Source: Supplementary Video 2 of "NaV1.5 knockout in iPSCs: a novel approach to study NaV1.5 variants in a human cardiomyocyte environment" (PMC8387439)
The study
The authors use CRISPR-Cas9 to remove exon 6a of SCN5A, the gene for the cardiac sodium channel NaV1.5, in a healthy male human iPSC line. They differentiate the cells into cardiomyocytes with a monolayer protocol, compare them with unedited controls, and use them to express NaV1.5 variants.

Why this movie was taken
It is part of the basic description of the knockout cardiomyocytes; Supplementary Video 1 is the matching control. A single grey panel shows a monolayer of NaV1.5 knockout cells in phase contrast, with no fluorescent marker; black bars at the sides are not image. The stated field of view is 1.42 mm x 1.06 mm, though the picture may be cropped. It plays at normal speed. There is no printed clock, label or scale bar. The age of the culture and the frame interval are not stated, and no pacing or drug is mentioned. The movie is identified from its file number and caption.

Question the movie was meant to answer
What does the knockout monolayer look like, and does it show any movement over time; if so, where and with what timing?

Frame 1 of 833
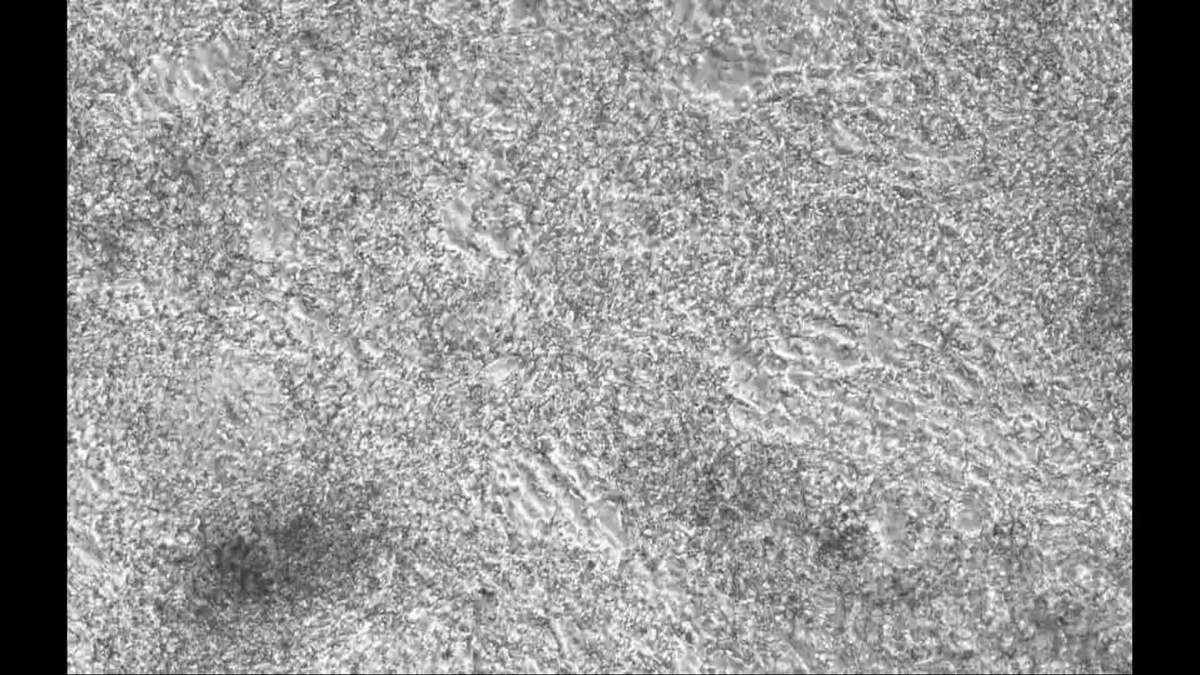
The knockout cells have formed a continuous, densely packed sheet; whether it is at rest or contracting cannot be told from one frame. Tightly packed, granular material fills nearly the whole field. It thickens into darker mounds where cells are probably piled up, and gives way to smoother patches with parallel ridges, where flatter, elongated cells seem to lie aligned. Phase contrast shows differences in thickness and refractive index, so it cannot separate cardiomyocytes from non-muscle cells, and the ridged patches could be either.

In other iPSC-derived cardiomyocytes, pacemaker currents and calcium cycling depolarise the membrane spontaneously. NaV1.5 then drives the fast upstroke, gap junctions pass the current to neighbours, and calcium entering through L-type channels triggers release from the sarcoplasmic reticulum, so the myofilaments shorten. Removing NaV1.5 should slow the upstroke and weaken conduction, but it need not abolish beating, because calcium current can support a slower action potential in partly depolarised, immature cells.

The movie therefore tests whether this sheet still contracts without NaV1.5, and whether its regions move together. Motion reports contraction only, not voltage, so a slowed upstroke could go unseen. The thick mounds and ridged patches offer good landmarks for tracking any shortening.

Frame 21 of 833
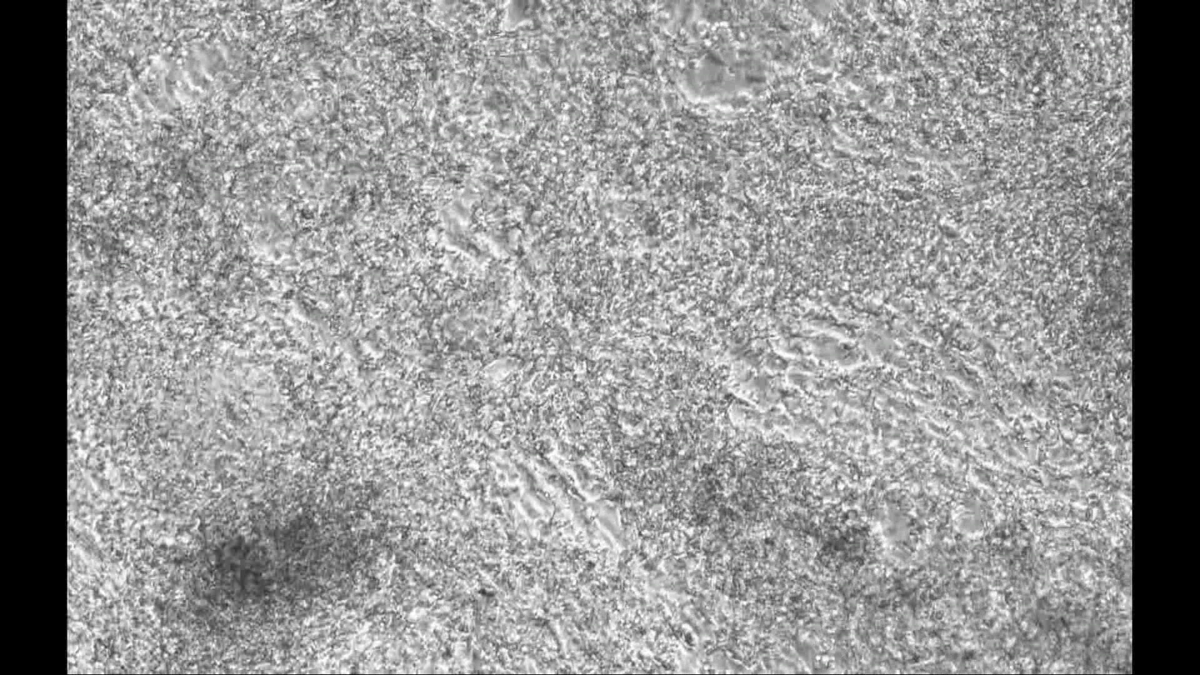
Part of the sheet changes shape and then settles, the first evidence that the knockout cells are mechanically active. The smooth patch at the upper edge opens into a rounder, flatter area with a sharp lower rim, and the ridges beside it fade. In the ridged field to the right of centre, some folds also smooth out. Most of the change comes between about frames 4 and 11, after which the patch holds its form. The dark mound at lower left stays in place, so cells are deforming locally; a stage or focus shift would have affected it too.

The likeliest reading is relaxation: the movie probably opened during a contraction, and as calcium is pumped back into the sarcoplasmic reticulum the cross-bridges let go and the crumpled patch springs flat. The reverse, neighbours shortening and stretching a passive patch, remains possible, and one transition cannot decide between them. A return to the folded shape would support repeated beating despite NaV1.5 loss.

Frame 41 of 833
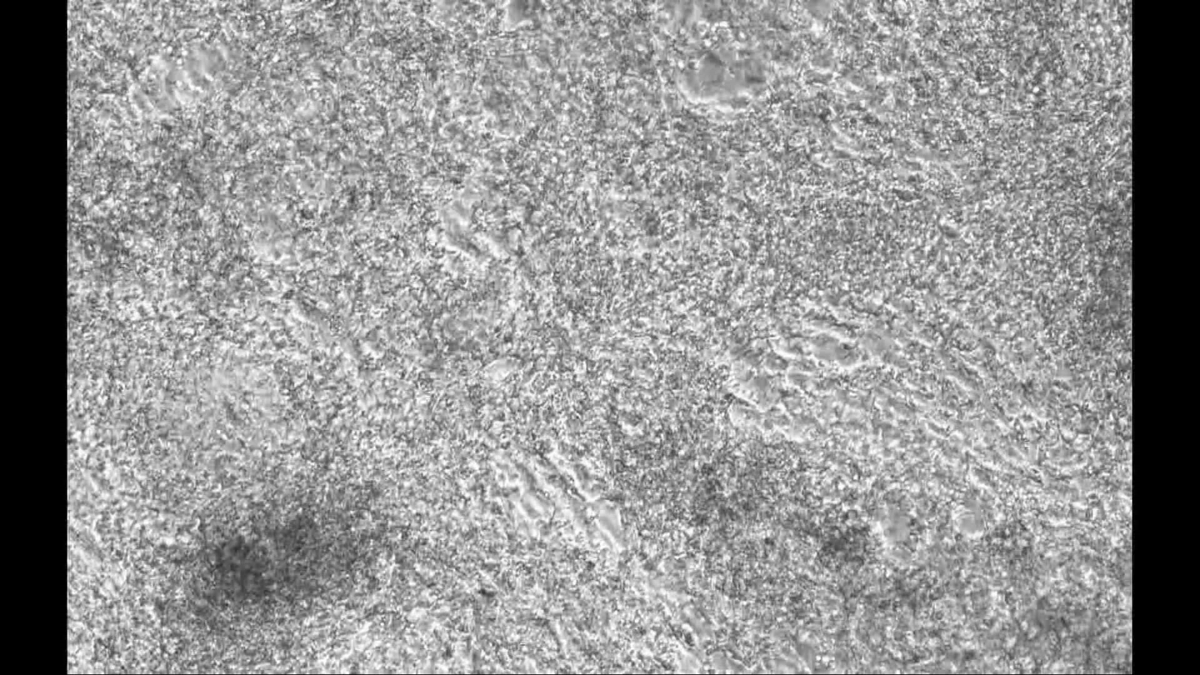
The sheet is mechanically quiet over this interval. The smooth patch at the upper edge keeps its rounded outline and sharp lower rim, and the ridged field right of centre keeps the same folds, with nothing beyond frame-to-frame flicker. The open shape reached by about frame 11 has therefore lasted some 30 frames, several times longer than the change that produced it.

That pattern modestly favours the relaxation reading: a brief movement followed by a long, stable plateau is what a beat ending in diastole would look like, whereas neighbours holding the patch stretched would need sustained contraction. In resting cardiomyocytes cytosolic calcium is low and few cross-bridges are attached, while pacemaker currents may slowly depolarise the membrane; none of that is visible here. Stillness does not show electrical silence, and without a second movement repeated beating in these knockout cells is still unproven.

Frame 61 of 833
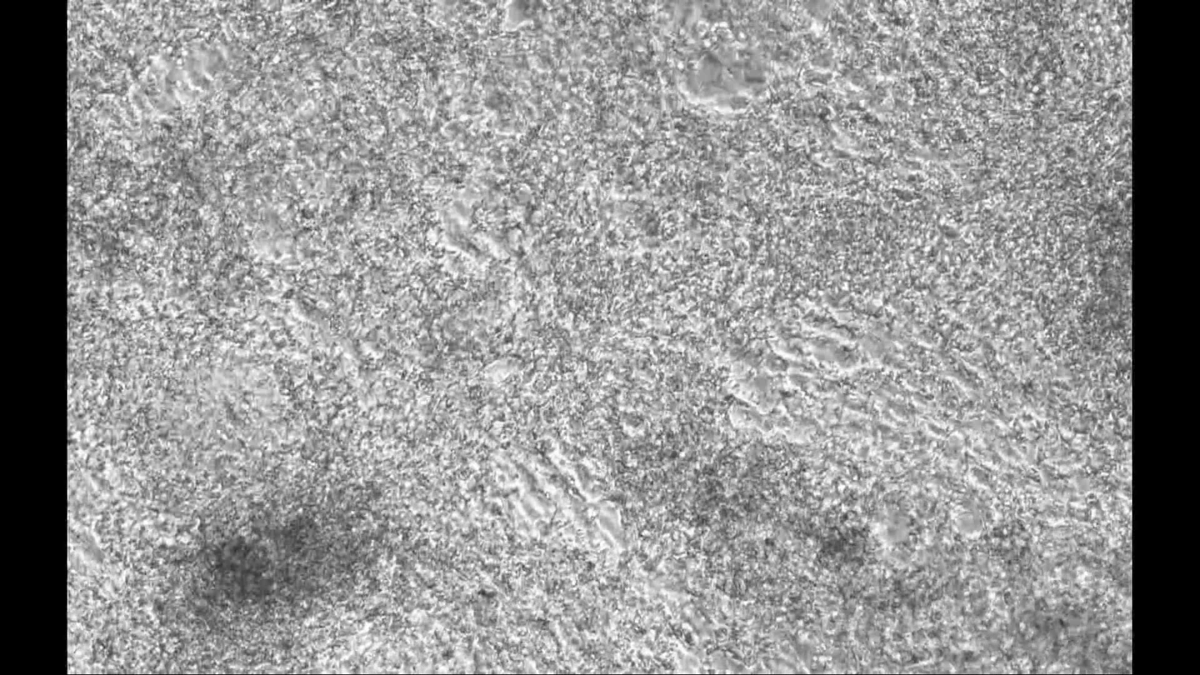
The knockout sheet ends its rest and starts a new contraction. It stays quiet through about frame 57: the upper patch holds its open outline and the ridged field its folds, so the plateau has lasted nearly 50 frames. That further supports reading it as the resting state, since sustained contraction by neighbouring cells is a less likely way to hold this shape for so long.

From about frame 59 the ridged field and the small round patch below it begin to move. By frame 61 both have shifted by roughly 2 micrometres if the stated field fills the picture width, far more than anything during the rest, while the dark mound hardly moves and the upper patch keeps its outline with only a slight displacement. Calcium is probably engaging the myofilaments here first, with the upper patch so far only nudged by its neighbours, although early activity there cannot be excluded. A second movement from the same resting shape supports repeated beating without NaV1.5; the folds should now deepen and the upper patch close toward its initial shape.

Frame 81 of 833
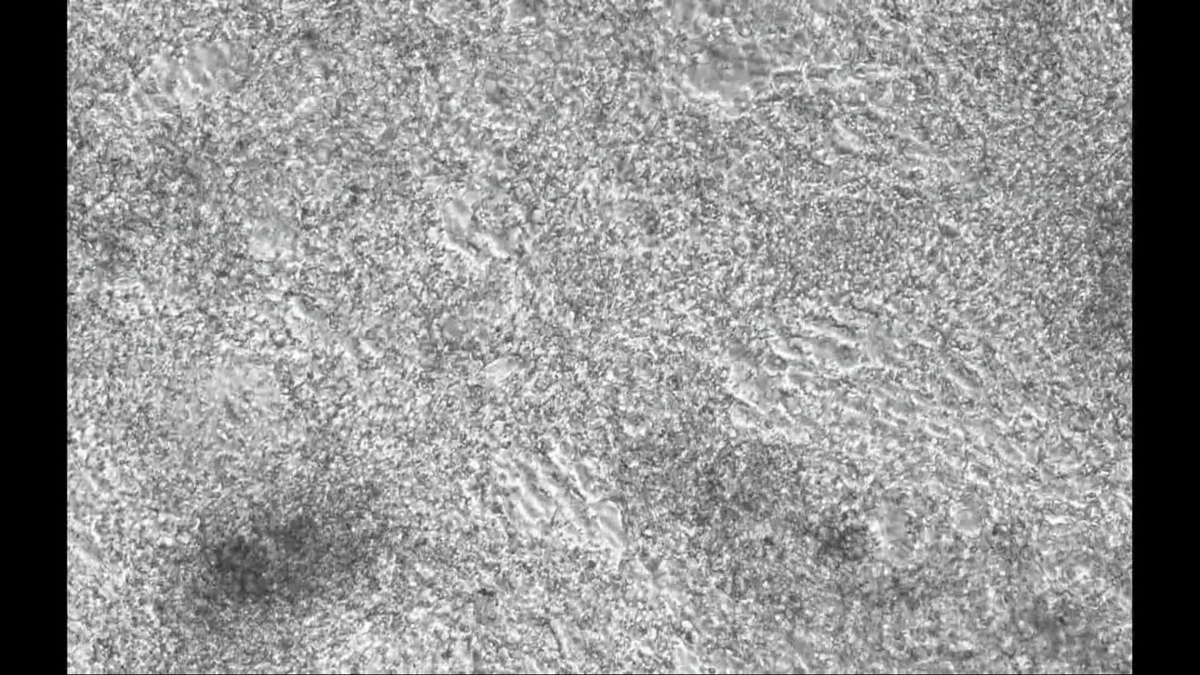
The knockout sheet contracts again, so its cells can shorten repeatedly without NaV1.5. The upper patch still has its round outline at about frame 64, after the ridged field has already made most of its movement. By frame 71 the patch has flattened, its lower rim has softened, and a long crease runs from it into the neighbouring cells, returning it toward its opening shape. The ridged field and the small round patch below it are drawn toward each other, so the tissue between them shortens, while the band between the ridged field and the upper patch is stretched. The dark mound stays put, which argues against a stage shift.

From about frame 71 to 81 the upper patch holds its deformed shape, but the ridged field is already letting go and has lost more than half of its movement by 81. Calcium entering through L-type channels probably keeps cross-bridges engaged for longer than the upstroke, but the movie shows neither calcium nor voltage. The creased patch may be passively buckled by contracting neighbours. The distant regions move within about five frames of each other, suggesting electrical coupling, though mechanical pulling could contribute. Two movements cannot establish a regular rhythm.

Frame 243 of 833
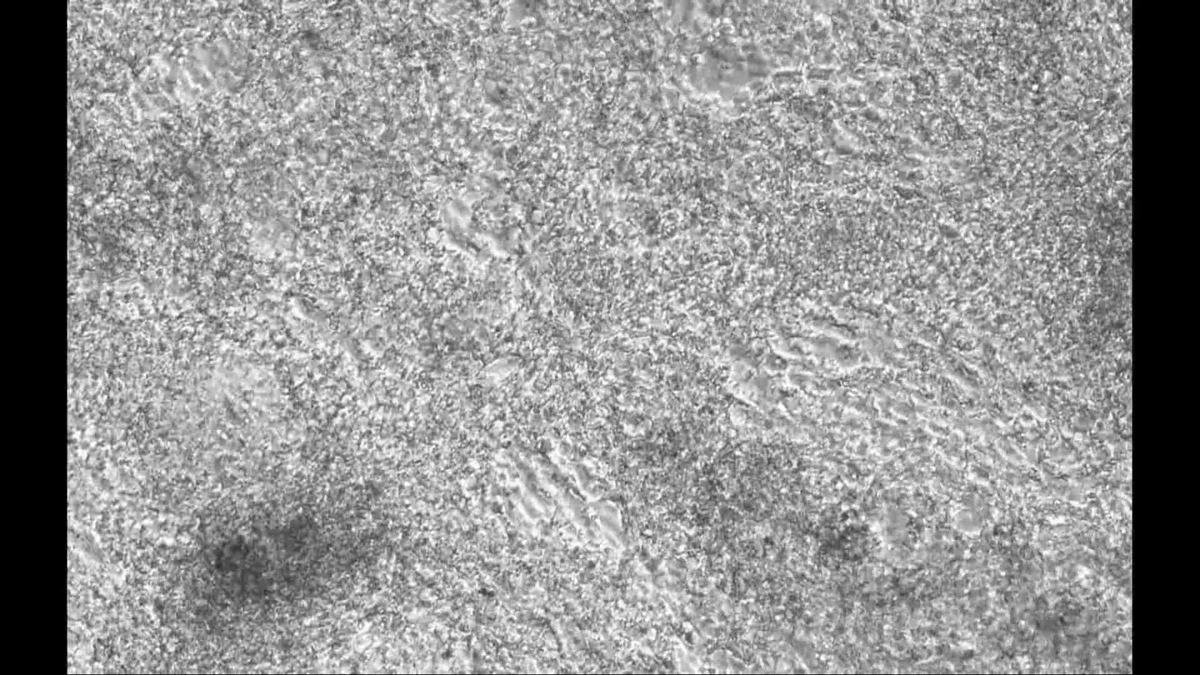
The knockout sheet keeps beating, now with evidence of a regular rhythm. New contractions begin near frames 139 and 219, each about 80 frames after the last. The upper patch is creased at frame 163, largely reopened by 173 and round until 223, then creased again by 233 and 243. More than half of each cycle is spent relaxed. The frame interval is unstated, so the true rate stays unknown.

Because the same crease and folds return as at frame 81, the tissue is probably recoiling elastically, with no lasting rearrangement. Such regularity suggests a stable pacemaker region, probably depolarising through pacemaker currents and calcium cycling, with L-type calcium current carrying the upstroke; residual sodium current through other isoforms is possible.

The regions are coupled but not simultaneous. At frame 223 the ridged field is already well into its shortening while the upper patch is still round, and at 243 the ridged field has released much of its tension while the patch remains creased. A delay in excitation would do this, but so would mechanical pulling or uneven stiffness.

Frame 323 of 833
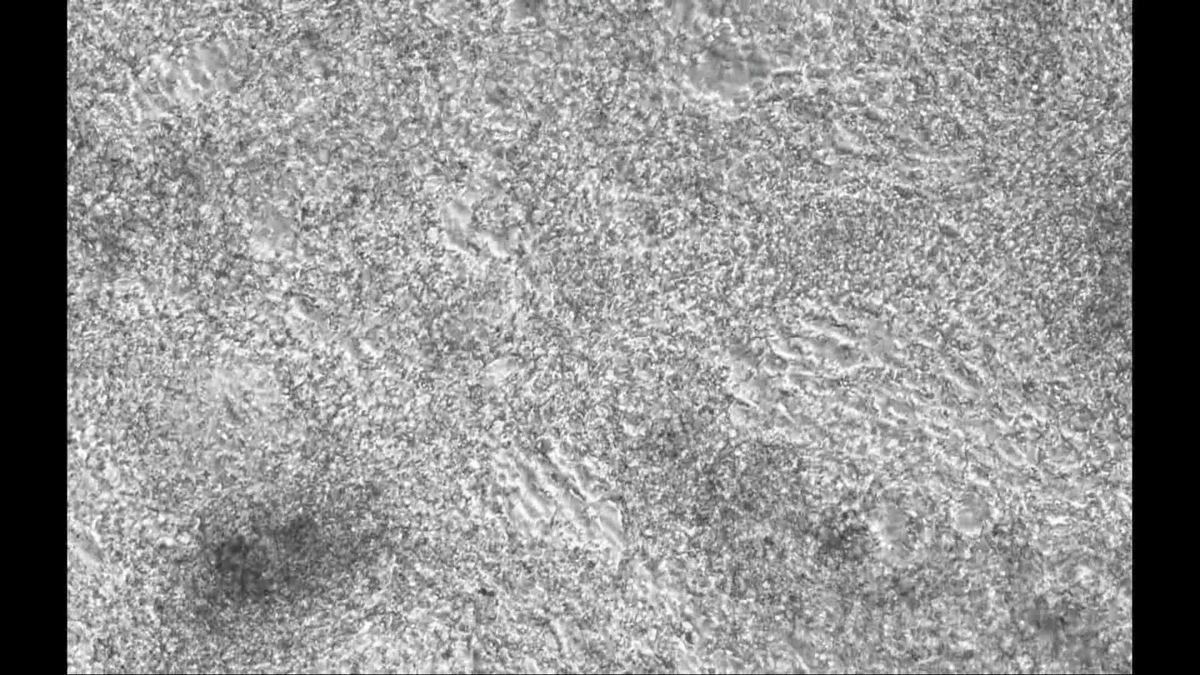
The knockout sheet completes another beat much like the earlier ones. The upper patch, creased at frame 243, is round with a sharp lower rim by 256 and stays so until a new contraction begins near frame 300, first in the ridged field. The patch follows within a few frames: it is clearly creased by 311 and still creased at 323. The last two contractions began about 80 frames apart, matching the earlier cycle, with no extra beat between them.

The ridges and mounds return to nearly the same positions, so the tissue shows no lasting rearrangement. A long relaxed phase fits diastole, with calcium probably cleared into the sarcoplasmic reticulum and out of the cell while pacemaker currents bring the membrane back to threshold. Frames 243 and 323 fall at the same phase of the beat, about 24 frames after it begins, and the landmarks are displaced almost equally in both. The ridged field is partly released and the small patch below it is rounding up, while the upper patch is still pulled out of shape. The force reaching these landmarks is therefore not visibly weakening.

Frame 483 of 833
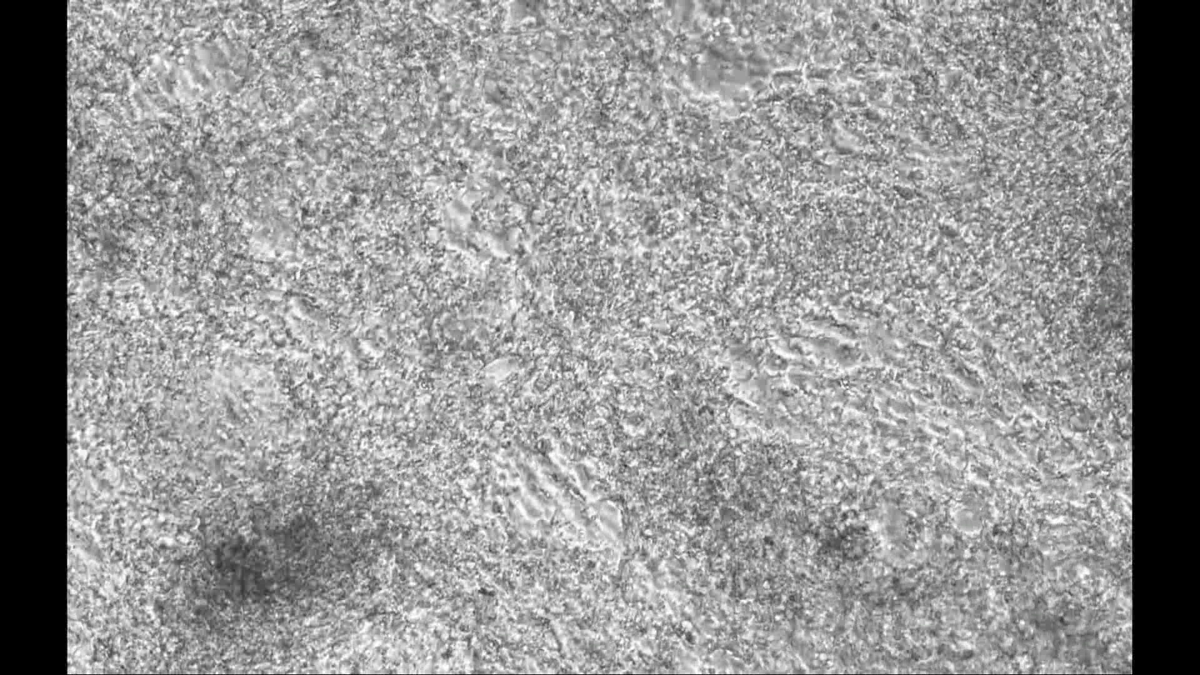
The knockout sheet keeps its rhythm and contracted shape, with no sign of fatigue or lasting remodelling. Contractions begin near frames 380 and 460. The upper patch is still creased at frame 403, reopening by 413, round until 463, and creased again at 473 and 483. The cycle holds at about 80 frames and varies by less than one frame from beat to beat. Such stability fits one dominant pacemaker region, with calcium cleared and membrane excitability recovering each time.

The sheet at 483 matches that at 323 in the position of its landmarks, because both frames fall at the same phase: the ridged field and the small patch below it are releasing while the upper patch is still held in its creased shape. At 473, earlier in the same beat, the ridged field and small patch are still strongly displaced. The upper patch therefore both enters and leaves contraction after the ridged field, by about four and seven frames. Sustained beating shows that NaV1.5 is dispensable for contraction here, but says nothing about upstroke speed.

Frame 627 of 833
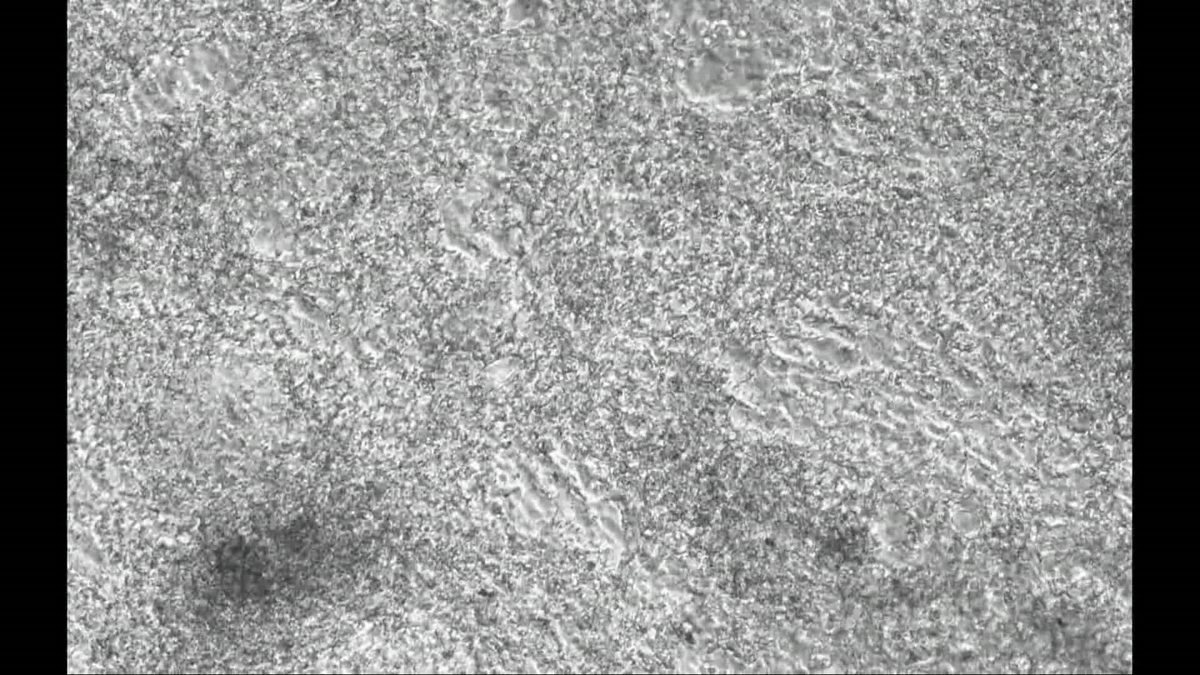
The knockout sheet keeps beating at the same pace, with contractions beginning near frames 540 and 620, and its regions are clearly out of step. At frame 627 the ridged field has completed most of its movement and the small patch below it has narrowed, while the upper patch has only begun to shift and still keeps a round outline. Frame 547 shows nearly the same state one cycle earlier. Seven beats since the onset near frame 59 average about 80 frames, as expected from one stable pacemaker region.

The order is the one seen at frames 59 to 64: the lower part of the sheet, including the ridged field, shortens first and the upper patch last, with a spread of about five frames. In the matching control movie the movement rises across the field within about two frames, so this knockout sheet is less synchronous than that control. An excitation wave arriving later at the upper patch would explain this, and loss of NaV1.5 should slow conduction. However, local stiffness or passive pulling could also delay the patch, and one sheet of each kind cannot settle it. The tissue shows no lasting change.

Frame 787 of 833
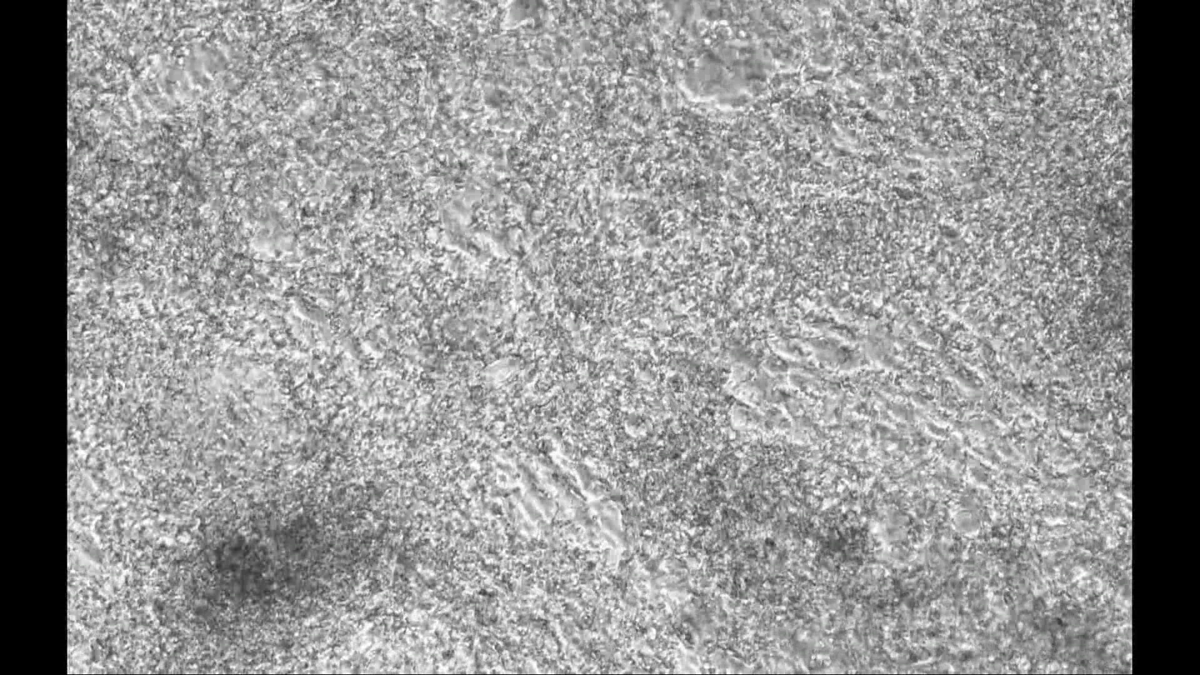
The knockout sheet goes through two more cycles with no change in rhythm or structure; contractions begin near frames 700 and 781. The ridged folds have shifted and the small patch below them has narrowed at frame 787, as at 707 and 627, while the upper patch is still round and only starting to move. Nine cycles since frame 59 average about 80 frames, with none missed. In the beat between, the upper patch is creased at 717 and 727 and round again by 737; its deformation takes up roughly a third of the cycle, as in earlier beats, with no sign of prolonged contraction. The landmarks also move as far as they did at the start, so contraction is not visibly weakening.

The ridged field leads the upper patch in every beat, by four to five frames, which rules out noise. A fixed order suggests excitation from the same pacemaker region travelling by a stable route, although fixed differences in stiffness would repeat equally well. Calcium handling and excitability probably recover fully between beats. Whether the lag is electrical at all needs voltage mapping.

